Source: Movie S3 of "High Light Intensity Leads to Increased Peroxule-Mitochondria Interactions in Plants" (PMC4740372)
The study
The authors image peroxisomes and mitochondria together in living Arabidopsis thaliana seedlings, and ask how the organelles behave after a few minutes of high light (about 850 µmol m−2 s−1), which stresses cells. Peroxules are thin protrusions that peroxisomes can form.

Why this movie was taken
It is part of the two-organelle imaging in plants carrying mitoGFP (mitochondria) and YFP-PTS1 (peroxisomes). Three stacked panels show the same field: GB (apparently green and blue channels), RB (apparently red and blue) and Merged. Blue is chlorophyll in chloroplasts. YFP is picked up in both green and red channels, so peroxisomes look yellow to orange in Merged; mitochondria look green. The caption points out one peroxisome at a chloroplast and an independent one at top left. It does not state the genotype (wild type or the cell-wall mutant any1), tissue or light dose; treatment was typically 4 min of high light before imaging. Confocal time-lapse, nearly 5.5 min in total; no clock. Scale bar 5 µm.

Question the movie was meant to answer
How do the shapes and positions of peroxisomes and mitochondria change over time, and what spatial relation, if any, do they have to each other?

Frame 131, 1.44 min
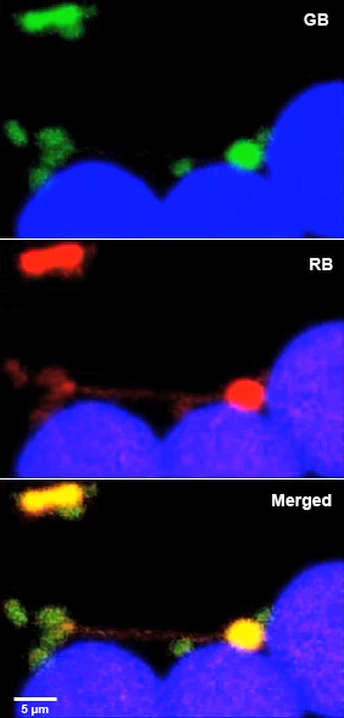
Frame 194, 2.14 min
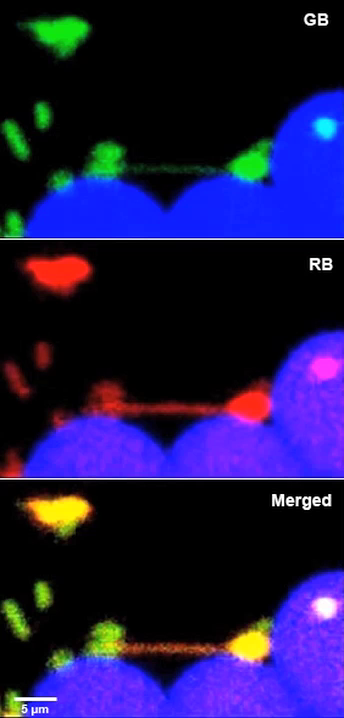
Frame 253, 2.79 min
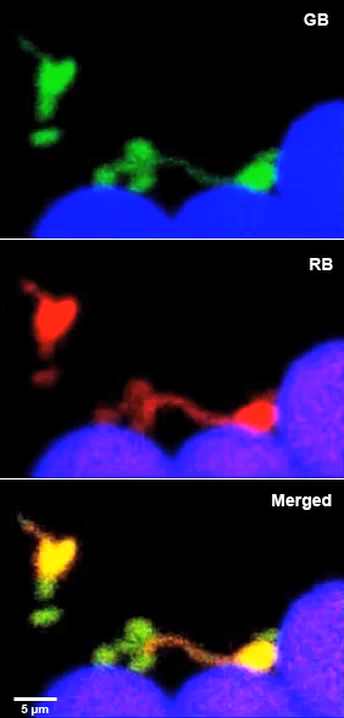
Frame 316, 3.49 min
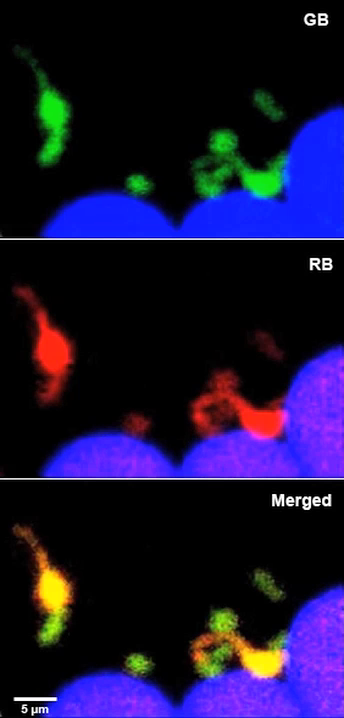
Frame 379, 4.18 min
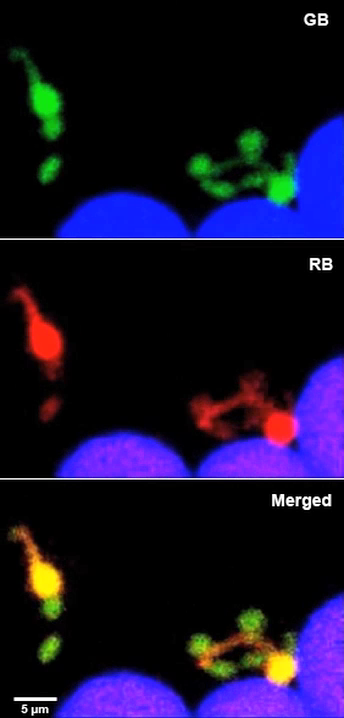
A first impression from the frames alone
The peroxule and its mitochondria come in together, but the thread goes slack and curls instead of reeling in taut. The frames show the tip and mitochondria approaching the body. The thread is straight to about 2.67 min, S-shaped at 2.79-2.82 min, kinked by 3.14 min and hooked around the mitochondria by 3.45-3.49 min. It is established that peroxules can retract and that ER and actin shape organelle movement. Inference: a slack thread cannot be the rope pulling its cargo, so late 'retraction' is probably delivery of tip and mitochondria by ER or actin, followed by membrane uptake. This would mean that the pull-in model for peroxule-mitochondrion clustering needs a second mode.

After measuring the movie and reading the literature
Peroxisome thread bends while bringing mitochondria in
One long thin peroxisome extension first shortened straight and later shortened while bent into an S and a hook, with mitochondria staying near its tip, so a simple taut reel-in does not describe the later part, but what moved it is not visible.

The decisive tests cannot be run here: there is no 3D stack, no ER or actin label on this peroxule, and no inhibitor. The only ER-labelled movie, S7, shows no long peroxule I could resolve. What moves the thread is therefore untested.

What can be seen is one peroxule in one cell. After light stress, this thin peroxisome extension carries small mitochondria near its tip. Using one frame per unique scan (83 scans), I traced its red-excess signal at three settings. It shortens twice. From frame 132 to 192 it shortens by about 6 um and is bent in only 1 of 11 scans. After a stall it begins to shorten again, still straight to frame 252. From 258 to 312 it shortens further, 14.6 to 10.1 um, and is bent in 9 of 10 scans, passing from S to kink to hook. The mitochondria stay within about 3 um of the tip. It then lengthens again, still bent in 11 of 11 scans.

Several results go against a strong reading. The straight phase drew in the tip as fast as the bent phase, so taut retraction also occurs. The straight-to-S switch coincides with a focus or sample jump, so its timing is unreliable and the thread may already have been curved in depth. If parts covered by mitochondria are kept in the trace, the bending is smaller and nearly absent at frame 300. Still, a straight thread cannot project as a hook, and the hook outlasts the jump.

One of four other movies opened repeats bent shortening: one S5 peroxule goes from 1.01-1.04 to 1.11 contour/chord while shortening, but it loses its tip mitochondrion. S6 is spoiled by focus changes, and S4 was not measured.

The interpretation is partly supported. Late shortening is not a straight reel-in. But bent is not the same as tensionless: a thread draped round side anchors is bent and taut, and a mitochondrion sits at the kink. My best account, about 55%, is a flexible tube attached at several points that are moved from outside, probably by ER and actin, while it shortens.

The paper proposes no pull-in model to overturn. It already reports peroxule and mitochondrial movement in tandem with ER, and its Figure 3 shows curved peroxules without measuring them. Earlier work describes peroxules retracting along ER and peroxisomes contorting with it, and stromules forming hooks as ER reorganises. What is left as new is small: a measured bent shortening of one mitochondrion-bearing peroxule.

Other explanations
1) Bent but taut round side anchors, ~20%. For: a mitochondrion sits at the kink from f270. Against: no visible mitochondrion at the S crest at f258-264, but ER would be invisible. 2) Thread already curved in depth and brought into view by the focus/position jump, ~20% as cause of the straight-to-S onset. For: same scan. Against: bending persists and changes from S to hook over later scans without such a jump; a straight thread cannot project as a hook. 3) Passive recoil after tip release, mitochondria carried by streaming, ~5%. Against: slow, mitochondria stay, thread re-extends. 4) Raster distortion, <3%: shapes persist over several scans. The original idea, wholly slack thread and delivery by ER/actin followed by membrane uptake, is contained in the best account but its 'no tension' and 'membrane uptake' parts are untested.

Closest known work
Nearest for peroxules: PMC3721060 (opened, passages): peroxules extend and retract along ER tubules; tubular peroxisomes of apm1 contort with ER. Nearest for shape: PMC10726010 (opened, passages): a stromule region retracts and 'morphs into hooked forms that correlate with dynamic reorganization of underlying ER' (plastids, not peroxisomes). PMC4740372 (opened, source): same clusters, ER-linked movement, shape unmeasured. PMC5815851 (opened, passages): kinked stromules at microtubule junctions, actin anchors. PMC8990311 (opened, passages): ER mediates organelle interactions; no bending retraction in passages read. Sinclair 2009 not opened. Left as new: only the measured bent shortening of a mitochondrion-bearing peroxule, one event here.

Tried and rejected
Repeated frames as false continuity: one frame per unique scan used. Panel misregistration: 0 px. Mitochondrial bleed-through as the hook: excess-red tracing keeps it, though without subtraction bending is weaker. Width as thickening: contaminated by mitochondria. Brightness as membrane uptake: confounded by focus. ER co-movement in S7: no resolvable long peroxule. Traces before f132 unreliable because the thread is dim. 'Retraction always slack': rejected, early shortening was straight in 10 of 11 scans.

